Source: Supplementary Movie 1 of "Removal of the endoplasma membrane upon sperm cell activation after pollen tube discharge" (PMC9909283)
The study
In pollen and pollen tubes of Arabidopsis thaliana, the two immotile sperm cells are enclosed by a single membrane of vegetative-cell origin, the inner vegetative plasma membrane (IVPM). The authors use live imaging to study this membrane around the time of double fertilization.

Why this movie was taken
To film the IVPM in wild-type ovules in a semi-in vivo fertilization assay, where dissected ovules lie on medium in front of a cut, pollinated style. Pollen carries two markers: pACA3:Lyn24-mNeonGreen (green), an acylated membrane label expressed from a vegetative-cell promoter that labels the IVPM, and pRPS5A:H2B-tdTomato (magenta), a nuclear marker. Spinning-disk confocal, 60x objective, one image per minute. Ovules are labelled #1, #2 and #3 and appear to be shown one after another, each with a clock in minutes; the first frame is ovule #1 at -14 min, the last is ovule #3 at 6 min. What time zero marks is not stated. Arrowheads mark sperm nuclei; asterisks mark green signal the authors point out. No scale bar is visible in the frames seen.

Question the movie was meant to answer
How do the green membrane signal and the sperm nuclei look and behave over time in each ovule?

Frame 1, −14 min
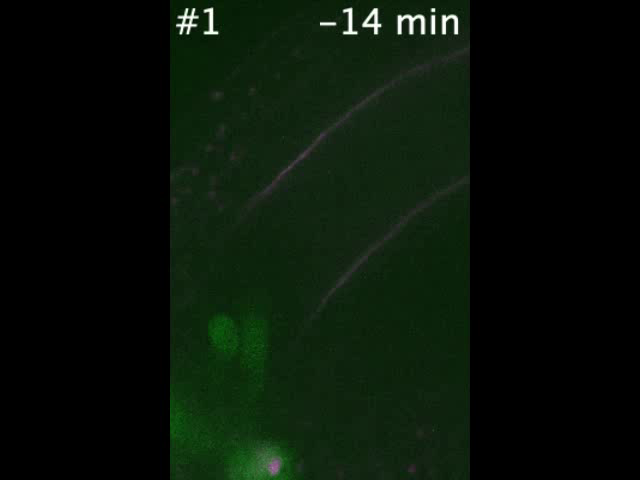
A pollen tube is probably delivering its cargo to this ovule, though fertilization has not visibly begun. The tube is one large vegetative cell that carries two sperm cells, which cannot swim, inside its cytoplasm. The inner vegetative plasma membrane (IVPM) wraps both sperm, so each lies behind a vegetative membrane as well as its own. In Arabidopsis generally, synergids beside the egg attract the tube through the micropyle. The tube then bursts in the receptive synergid and releases the sperm; one fuses with the egg and the other with the central cell. The IVPM must therefore open or come off before sperm membranes can meet their targets, and this movie probes when and how.

At −14 min, the compact H2B-tdTomato spot within a blurred Lyn24-mNeonGreen patch, at the lower edge of the field, fits a nucleus inside a pollen tube. I cannot tell whether it belongs to a sperm or the vegetative cell, and no paired sperm nuclei or outlined IVPM are resolved. Two diffuse mNeonGreen-channel bodies nearby could be out-of-focus stretches of tube, or ovule cells that fluoresce on their own. The long, faint arcs probably mark ovule cell-layer boundaries, likely by autofluorescence, since H2B should label only nuclei.

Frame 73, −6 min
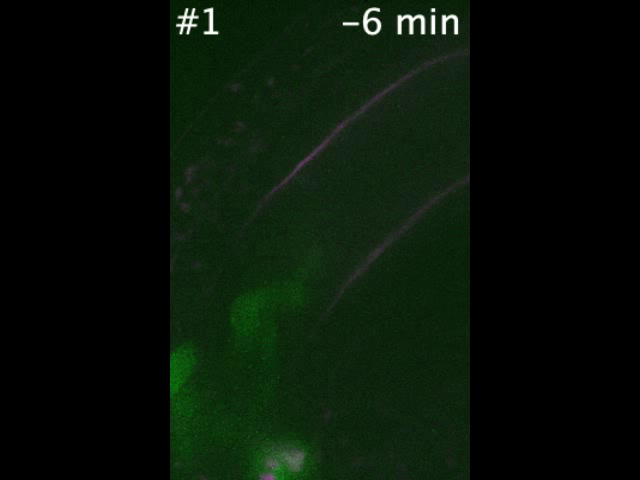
The pollen tube is probably still growing through the ovule, with no visible discharge or fertilization. The mNeonGreen-labelled body beside the inner ovule boundary joins its neighbour and sends out a faint extension that lengthens gradually from about −11 min. The ovule drifts the same way, but drift would move the whole body without adding this extension. That favours a tube bending and advancing in and out of the focal plane over the autofluorescent ovule cells I allowed earlier. A second labelled body appearing at the field's edge might be another stretch of tube, or another tube.

In the Lyn24 patch below, two H2B-tdTomato spots are distinct by about −10 to −9 min, a pairing that fits two sperm nuclei. The second probably came into the field or focus rather than forming by division. The paler patch beside them could be a blurred vegetative nucleus or autofluorescence. No IVPM outline is resolved, so its integrity remains unknown.

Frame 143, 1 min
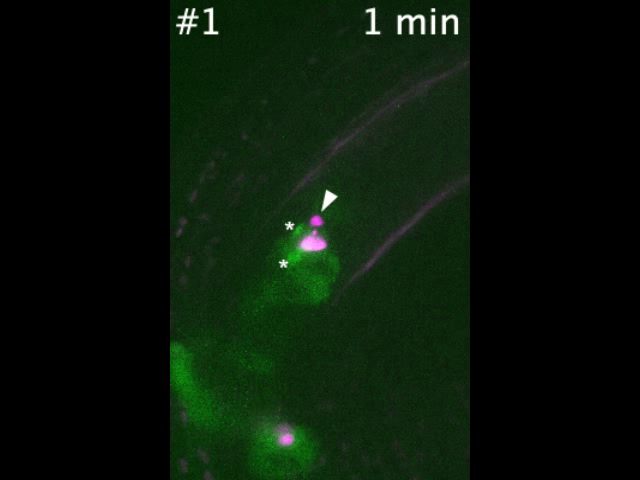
The pollen tube discharges between −1 and 0 min, releasing sperm into the ovule, probably into the receptive synergid. Until −1 min its tip is a smooth, blunt cylinder, slowly advancing and coming into focus. At 0 min that outline has already given way to a wider, uneven spread of Lyn24-mNeonGreen with a bright, blurred H2B-tdTomato body at its front. Such an abrupt switch fits tip bursting driven by turgor; time zero probably marks it.

By 1 min focus is better, and the arrowed sperm nucleus has no resolved Lyn24 ring. Instead, separate, irregular Lyn24 pieces (asterisks) lie beside the nuclei. They are probably fragments of the opened IVPM, already broken within about a minute of discharge, although discharged vegetative plasma membrane carrying Lyn24 could look alike. The larger nuclear body, which overlaps Lyn24, could be the vegetative nucleus or include the second sperm nucleus; a short H2B-tdTomato spur rises from it toward the arrowed nucleus. Gamete fusion is not visible.

The pair I had followed remains in the lower labelled patch after discharge, so it probably belongs to another tube rather than supplying these sperm.

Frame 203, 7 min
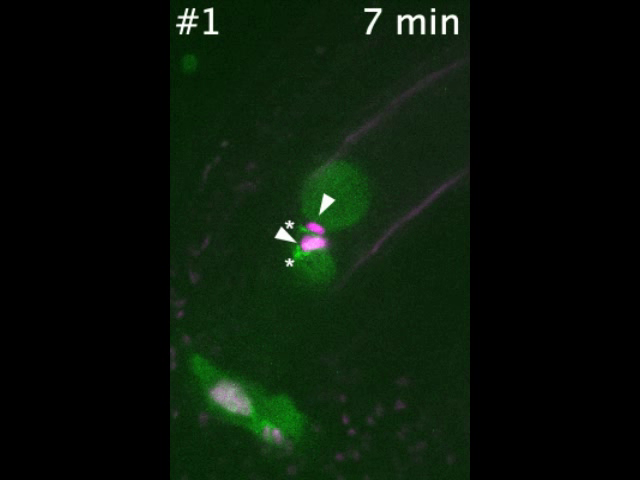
The discharged sperm stay almost stationary from 1 to 7 min, with no visible gamete fusion. In other live imaging of Arabidopsis, sperm pause for several minutes between egg and central cell, so this may be that pause. A thin H2B-tdTomato bridge runs from the larger nuclear body to the arrowed sperm nucleus, clearest at 5–6 min and gone by 7 min. It may be a lobe of the vegetative nucleus still attached to the sperm, since a sperm projection links them in Arabidopsis (PMC11828830), so the male germ unit may come apart only now. By 7 min the larger body looks two-part, and the second arrowhead marks one side, so it probably holds the second sperm nucleus overlapping the vegetative nucleus.

The Lyn24 fragments persist beside the nuclei, the lower one brightening to a peak at 5–6 min and shrinking by 7 min, while diffuse label behind them fades. This favours IVPM detached from the sperm and kept nearby, though other discharged membrane remains possible. A smooth, evenly filled sphere appears ahead of the sperm by 2 min, enlarges until about 5 min, then holds; it is probably discharged tube cytoplasm rounding up.

The other tube remains intact and now shows its male germ unit: two compact sperm nuclei and a paler vegetative nucleus, which shifts away from them between 4 and 7 min, stretching and then rounding.

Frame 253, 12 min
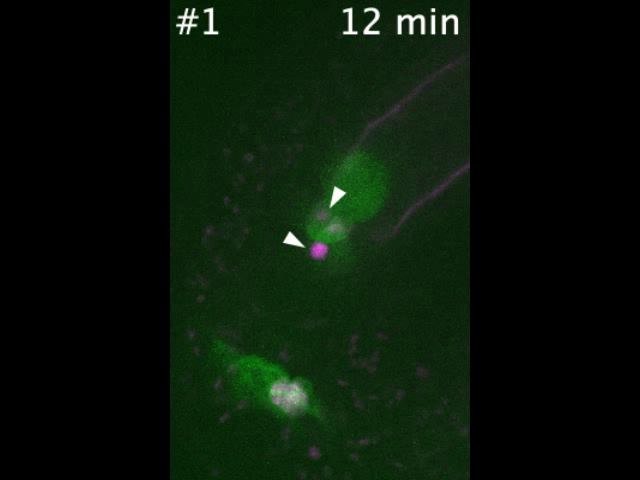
The two discharged sperm end their pause between 8 and 9 min: their nuclei part abruptly, then stay apart, probably as the sperm engage the egg and central cell. In other live imaging of Arabidopsis, sperm nuclei leaving the discharge site toward the female nuclei are read as a sign of gamete membrane fusion (PMC7835324), but no fusing membranes are visible here, and I cannot tell which sperm has which partner. One nucleus stays compact and rounds up, dimming slightly by 12 min. The other fades within a minute to a faint spot, too fast for chromatin decondensation alone, so it has probably left focus. The asterisked Lyn24 patches weaken at 8 min and are lost by 9 min, through dispersal or defocus.

The parting exposes a paler body, probably the vegetative nucleus that had overlapped the second sperm nucleus.

In the intact tube, the sperm nuclei reappear at 8–10 min, bordered by Lyn24 consistent with an enclosing IVPM, then vanish again. The lobed vegetative nucleus reverses toward them, suggesting cytoplasmic movement continues.

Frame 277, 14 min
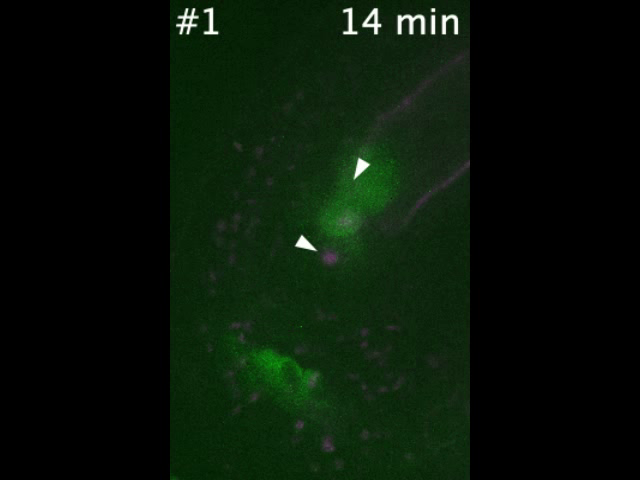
The discharged sperm nuclei are now moving farther apart, mainly because the fainter one travels away from its partner and the paler, probably vegetative nucleus, deeper between the ovule boundaries. The spacing widens at both 13 and 14 min and exceeds the ovule's drift, so this looks like directed movement. By 14 min, however, the nucleus itself is barely visible and only the arrowhead marks it. In other Arabidopsis work, actin carries the sperm nucleus inward after plasma membrane fusion. This nucleus may therefore be inside the central cell and its partner in the egg, though neither female cell is outlined.

The partner nucleus moves less, but its H2B-tdTomato signal fades and its edge softens. That could be early chromatin decondensation, but the discharged sphere blurs too, so defocus is at least part of it. No distinct IVPM remnant returns.

The second tube is still intact. Its large vegetative nucleus disappears by 13 min and Lyn24 then surrounds darker spaces, possibly vacuoles, as its contents move or the focal plane shifts.

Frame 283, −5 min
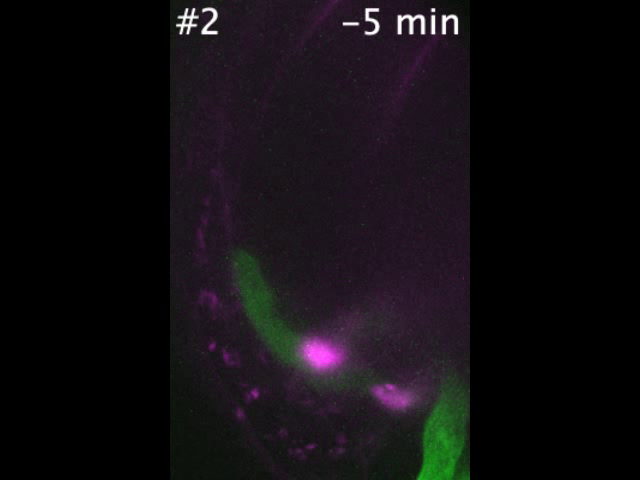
Ovule #2 is a new sample, so its cells do not continue from ovule #1. Its pollen tube still appears intact and has probably not yet delivered its sperm: a smooth, curved cylinder holds even Lyn24-mNeonGreen signal up to a blunt end, with no spread of contents like that after ovule #1's discharge. If zero again marks discharge, as I inferred, this is five minutes before it. The blunt end is probably the growing tip, but the clock does not advance here, so growth and its direction are not shown.

Two H2B-tdTomato bodies lie along the tube's faint rear course, so the male germ unit has probably come up behind the tip. The brighter, rounded one could be both sperm nuclei blurred together and the paler, elongated one the vegetative nucleus, or the reverse. No IVPM outline is resolved. The brighter Lyn24-labelled stretch nearby may be more of this tube or another tube.

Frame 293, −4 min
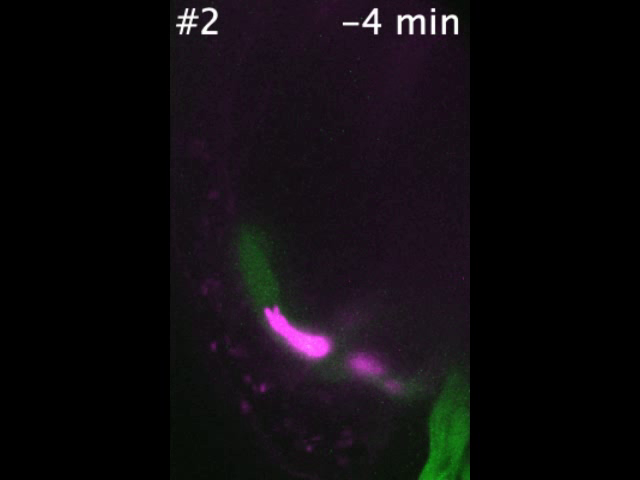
The pollen tube is still intact at −4 min, and its male germ unit is probably moving up behind the tip. The leading H2B-tdTomato body is now a long, curved rod following the tube's bend, forked at its front, while the paler body behind resolves into two spots. This arrangement favours a deformable vegetative nucleus in front with two sperm nuclei trailing it, as is common in growing Arabidopsis tubes. However, the order of brightness is opposite to ovule #1, and the fork leaves open two overlapping sperm nuclei.

The rod's front reaches well forward of its earlier position while its rear moves little, so the nucleus may be stretching as cytoplasmic motors pull it through the tube. Ovule features also change focus over this minute, so part of the elongation may be a rod coming into the focal plane.

The blunt end shifts slightly more than the ovule drifts, which hints at slow tip growth. Lyn24 shows no spilled contents, and no IVPM outline is resolved around the presumed sperm.

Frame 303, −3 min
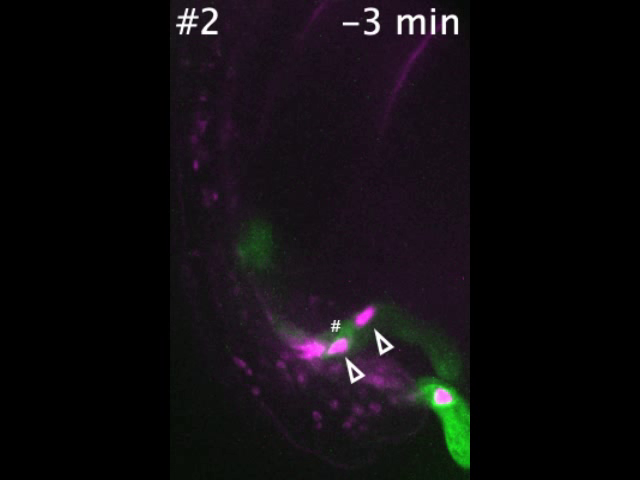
The male germ unit of ovule #2's tube now comes into view, still apparently inside an intact tube. The two arrowed sperm nuclei lie one behind the other, with a frayed H2B-tdTomato body, probably the vegetative nucleus, just ahead. Lyn24-mNeonGreen bridges the gap between the sperm and edges the front one, as expected if one IVPM encloses both, although tube cytoplasm could contribute. The # presumably points to this label.

Ovule boundaries sharpen abruptly, so the focal plane has shifted. That probably explains much of the rod's apparent shortening and the lost middle of the tube, so neither is good evidence for nuclear contraction or bursting. The sperm lie on an arched stretch of tube, while faint signal persists where I placed them, so those paler spots were probably not the sperm. The front sperm nucleus may have overlapped the rod's rear.

A compact nucleus also appears inside the brighter Lyn24-filled body nearby, probably a second tube.

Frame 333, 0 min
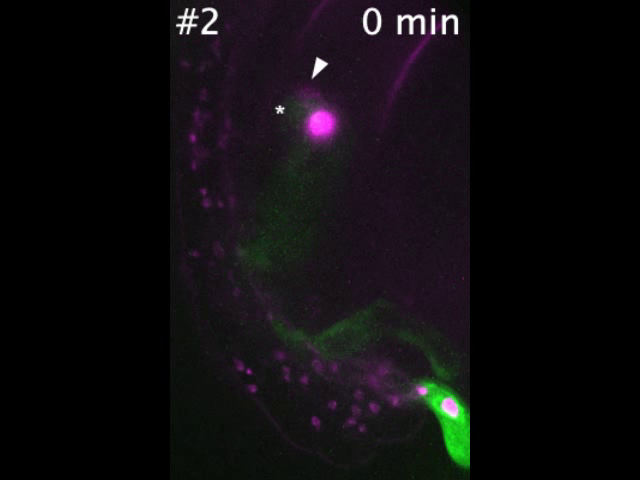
Ovule #2's pollen tube bursts between −1 and 0 min, flushing its contents deep into the ovule. Beforehand it stayed intact: the blunt end extended steadily, confirming a growing tip, while the vegetative nucleus thinned and blurred along the tube. The front sperm nucleus dimmed at −2 min, and by −1 min only one sat at the bend, perhaps the rear sperm advancing while its partner moved ahead or left focus. Lyn24 still surrounds that nucleus on every side at −1 min, as an intact IVPM in labelled cytoplasm would.

At 0 min the nuclei are gone from the bend and H2B-tdTomato appears far beyond the former tip, a jump too large for the preceding slow advance and consistent with turgor-driven discharge. The emptied tube dims to faint Lyn24 edges, while diffuse Lyn24 spreads ahead. This supports zero as discharge.

The arrowed sperm nucleus is faint, probably defocused, beside a bright sphere that may be the rounded vegetative nucleus, perhaps hiding the second sperm. Lyn24 by the asterisk is already a diffuse patch to one side, but the blur leaves the IVPM's state unresolved. The neighbouring tube remains intact.

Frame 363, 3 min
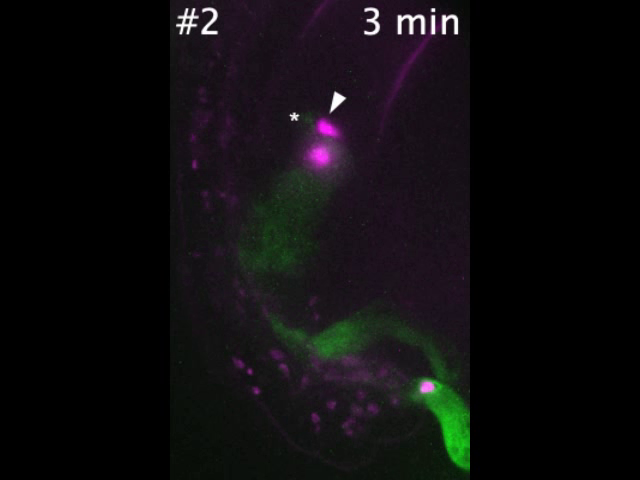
Ovule #2's discharged sperm and presumed vegetative nucleus recoil together toward the emptied tube, quickly in the first minute and then more slowly. Ovule tissue barely shifts, so they probably overshot in the burst and are settling back as pressure and deformed cells relax. The Lyn24-labelled outflow retracts with them into a better-bounded body, probably tube cytoplasm held in the degenerating synergid.

The arrowed sperm nucleus comes into focus as a compact, elongated body; its shape leaves open two overlapping sperm nuclei. Its IVPM has probably opened: by 1 min the outward side has no Lyn24 above background, whereas two minutes earlier the visible sperm nucleus at the bend was surrounded. Lyn24 remains only on the side near the asterisk and toward the vegetative nucleus, clearest at 1 min and weaker by 3 min, as a fragment or detached remnant would. Loss of the labelled cytoplasm around the sperm contributes to this contrast, but an intact wrapper should still leave a rim. The round nucleus shrinks inside a paler halo, probably through a change of focus. No fusion is visible.

In the neighbouring intact tube, the large nucleus advances to the front and the smaller one is no longer separately visible, so cytoplasmic transport continues there.

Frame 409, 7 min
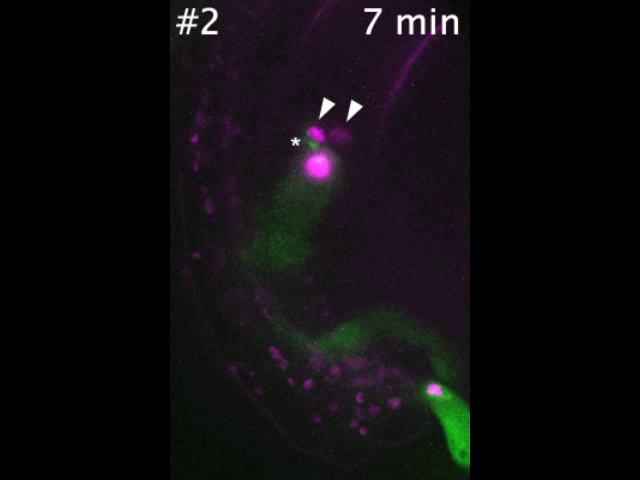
Ovule #2's two sperm part between 4 and 6 min, earlier and more gradually than in ovule #1. The elongated nuclear body resolves into two sperm nuclei at 4 min, confirming that they had overlapped; their spacing then widens and holds by 7 min. The sperm are probably engaging different female gametes, but fusion is not visible. The outer nucleus dims and broadens as it departs. It may be leaving focus, with chromatin decondensation possible, while its partner stays compact.

The faint Lyn24 patch fades by 5 min, and a compact one is clear by 6 min between the compact sperm nucleus and the vegetative nucleus. Lyn24 around the departing sperm is at background on every side, which favours a collapsed IVPM remnant left behind, although the patch could be other discharged membrane and the sperm is slightly out of focus.

The vegetative nucleus brightens and enlarges again, so its earlier dimming was probably defocus. The neighbouring tube remains intact, its nuclei shifting in and out of view.

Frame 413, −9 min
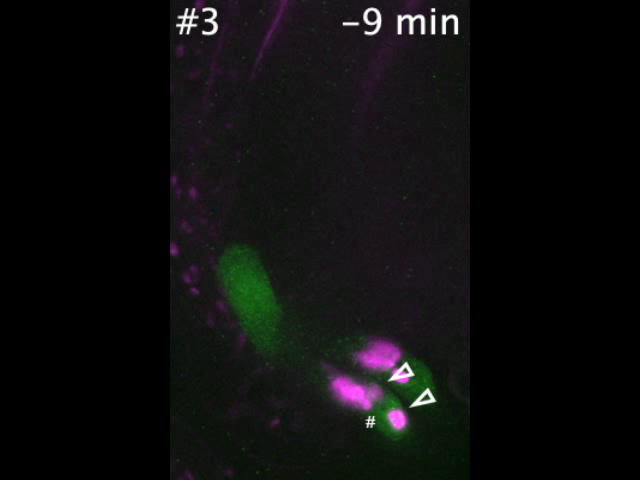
Ovule #3 is a fresh sample, and its pollen tube is probably still intact, carrying a sperm pair that has not been delivered. Deeper in the ovule, a smooth, blunt Lyn24-mNeonGreen cylinder, probably the growing tip, shows no spilled contents. Nearer the entry side, two labelled stretches lie side by side, each with its own large and small H2B-tdTomato bodies. This suggests two tubes, each with a male germ unit, although a looped tube is not excluded. Which one leads to the tip is unclear, because the connection is out of focus.

The open arrowheads seem to mark both sperm nuclei of the # stretch: a paler one against the large body and a compact one behind. The large body, probably the vegetative nucleus, tapers toward the tip, as if being pulled ahead of the sperm. Lyn24 spans the gap between the sperm and borders the rear one, fitting a shared IVPM, but cytoplasmic label could contribute. The clock does not advance, so no movement is shown.

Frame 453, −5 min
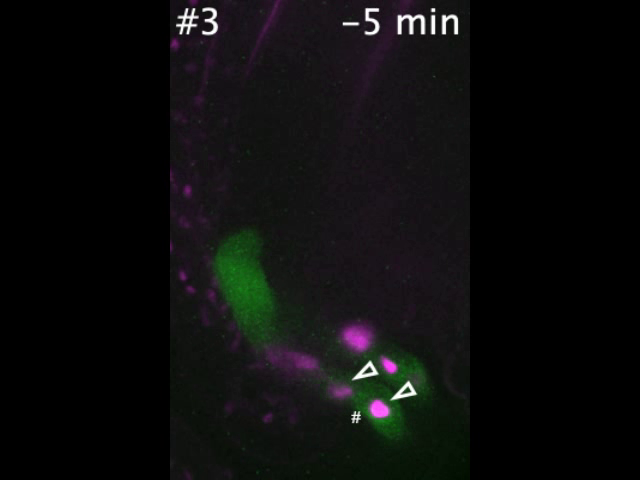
Ovule #3's tube resumes rapid growth as its male germ unit comes up behind the tip, and discharge has not begun. Until −6 min the blunt tip barely outpaces the ovule's drift; in the next minute it extends by nearly half a tube width and begins to bend. It may have slowed at the embryo sac entrance or against a synergid before moving on, though no female cell is outlined.

The vegetative nucleus leads: after slipping back slightly with the sperm at about −7 min, it stretches and dims, and by −5 min reaches the rear of the smooth Lyn24 cylinder. The # tube therefore probably supplies the tip. The two arrowed sperm nuclei follow more slowly, so a gap opens behind the vegetative nucleus. Immotile sperm must be carried. A pull from the vegetative nucleus is the common view, but kinesins linking actin and microtubules have been proposed to move the sperm themselves, back and forth (PMC7921805).

Lyn24 bridges the sperm best at −8 min, fitting a shared IVPM, but is diffuse by −5 min; because nuclei also brighten and dim with focus, this is not evidence of IVPM opening. In the neighbouring stretch, a large nucleus and two smaller ones separate by −6 min, supporting a second tube with its own germ unit.

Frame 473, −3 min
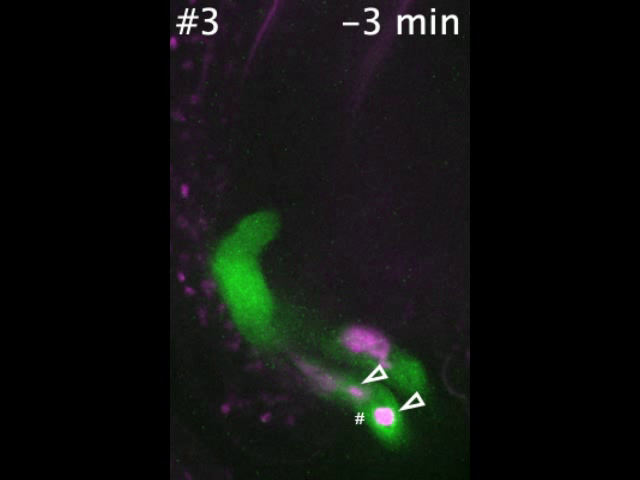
Ovule #3's tube keeps growing while its male germ unit slips backward, so tip growth and cargo transport are not locked together. The blunt tip extends at both −4 and −3 min, turning away from the ovule boundary as a narrower, hooked end. It may be steering around or along a synergid, though no female cell is outlined. The vegetative nucleus retreats from the Lyn24 cylinder, and by −3 min the front sperm nucleus has moved back with it. The rear sperm nucleus edges forward, then back. This opposes the small ovule drift, so transport probably reverses locally, as sperm do in other Arabidopsis tubes (PMC7921805). The gap that opened behind the vegetative nucleus was therefore transient.

Lyn24 closely borders the rear sperm nucleus at −3 min and continues toward the front one, as a shared IVPM would. However, Lyn24 nearly doubles in the growing tip within the same minute and brightens in the second tube too. Imaging or bright cytoplasm could therefore produce much of this rim. The neighbouring vegetative nucleus tapers rearward, and its small companion is no longer distinct. Neither tube has discharged.

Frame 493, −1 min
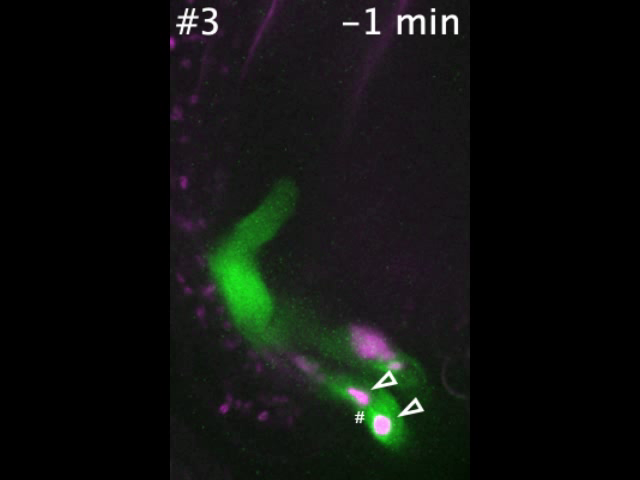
Ovule #3's tube is still elongating one minute before the expected discharge, while its sperm pair shuttles and makes no net advance. The hooked end has grown into a straighter, narrower cylinder, extending beyond ovule drift in both minutes, with no spilled contents. The two arrowed sperm nuclei move forward together by −2 min, then back by −1 min, keeping nearly the same spacing. This shared reversal suggests they are mechanically coupled, as sperm within one IVPM would be, though streaming could carry both. The rear nucleus's dimming and recovery are probably focus.

The vegetative nucleus fades and the gap ahead of the front sperm reopens. By −1 min a Lyn24 streak extends into that gap, possibly IVPM around the cytoplasmic projection that links sperm to vegetative nucleus in Arabidopsis (PMC11828830). However, Lyn24 also fills the stretch the rear sperm vacates at −2 min, so labelled cytoplasm contributes to signal around the sperm.

In the neighbouring intact tube, a small Lyn24-bordered nucleus reappears behind the large one.

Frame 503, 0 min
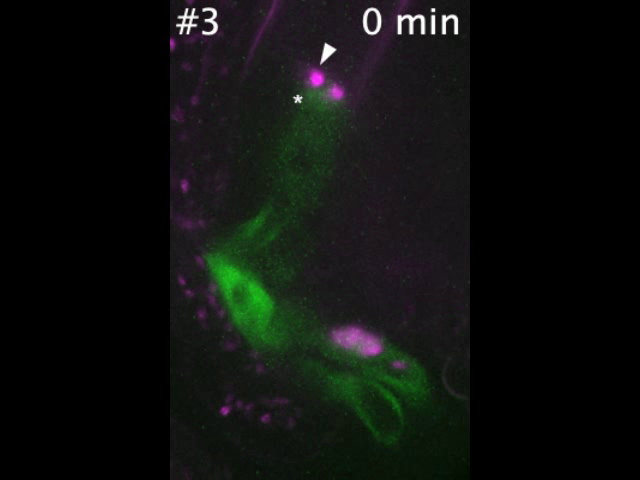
Ovule #3's pollen tube bursts between −1 and 0 min, sweeping its sperm along the tube and well past the former tip in under a minute. Both arrowed sperm nuclei vanish from the # stretch, and two compact H2B-tdTomato bodies appear deep in the ovule, probably in or beyond the receptive synergid. After all that back-and-forth shuttling, a one-way jump this large fits turgor-driven flow, and a third discharge at zero strengthens that reading of the clock.

The # stretch is now a hollow Lyn24 outline, probably plasma membrane left by the escaping cytoplasm. Residual contents with a dark, vacuole-like space remain behind the bend, while diffuse Lyn24 spreads ahead.

The two bodies could be the sperm pair, but only one is arrowed, so the other may be or hide the vegetative nucleus. Faint Lyn24 at the asterisk lies behind them without ringing either. That is compatible with an opened IVPM, though discharged cytoplasm or defocus could explain it.

The neighbouring tube keeps its germ unit, confirming it is separate; its vegetative nucleus shifts forward.

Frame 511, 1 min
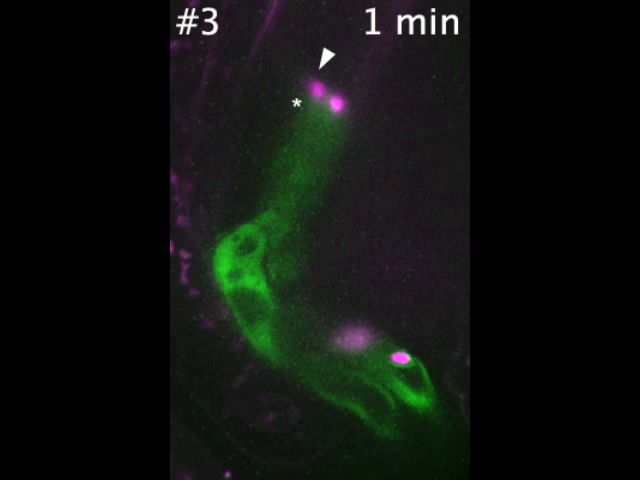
Ovule #3's discharged cells recoil slightly toward the emptied tube, as in ovule #2, probably as pressure and deformed tissue relax after the burst. Both H2B-tdTomato bodies move back together, while the nearby ovule boundary hardly shifts. The arrowed body, nearly round at 0 min, is elongated by 1 min, so it could hold both sperm nuclei overlapping and leave the unarrowed body as the vegetative nucleus. If so, the pair has not visibly parted, and fusion is not visible. The bodies' opposite brightness changes are probably focus.

Lyn24 forms a smoother column behind the sperm, probably discharged cytoplasm settling, and no ring surrounds either body. At the asterisk it is barely distinct from this column, so no IVPM fragment can be singled out. At the bend, residual Lyn24-labelled cytoplasm now surrounds several dark spaces, probably vacuoles, through rearrangement or a focal shift.

In the neighbouring intact tube, a sharpened sperm nucleus carries a close Lyn24 rim, consistent with an enclosing IVPM and a useful contrast to the discharged pair, which is less sharply imaged.

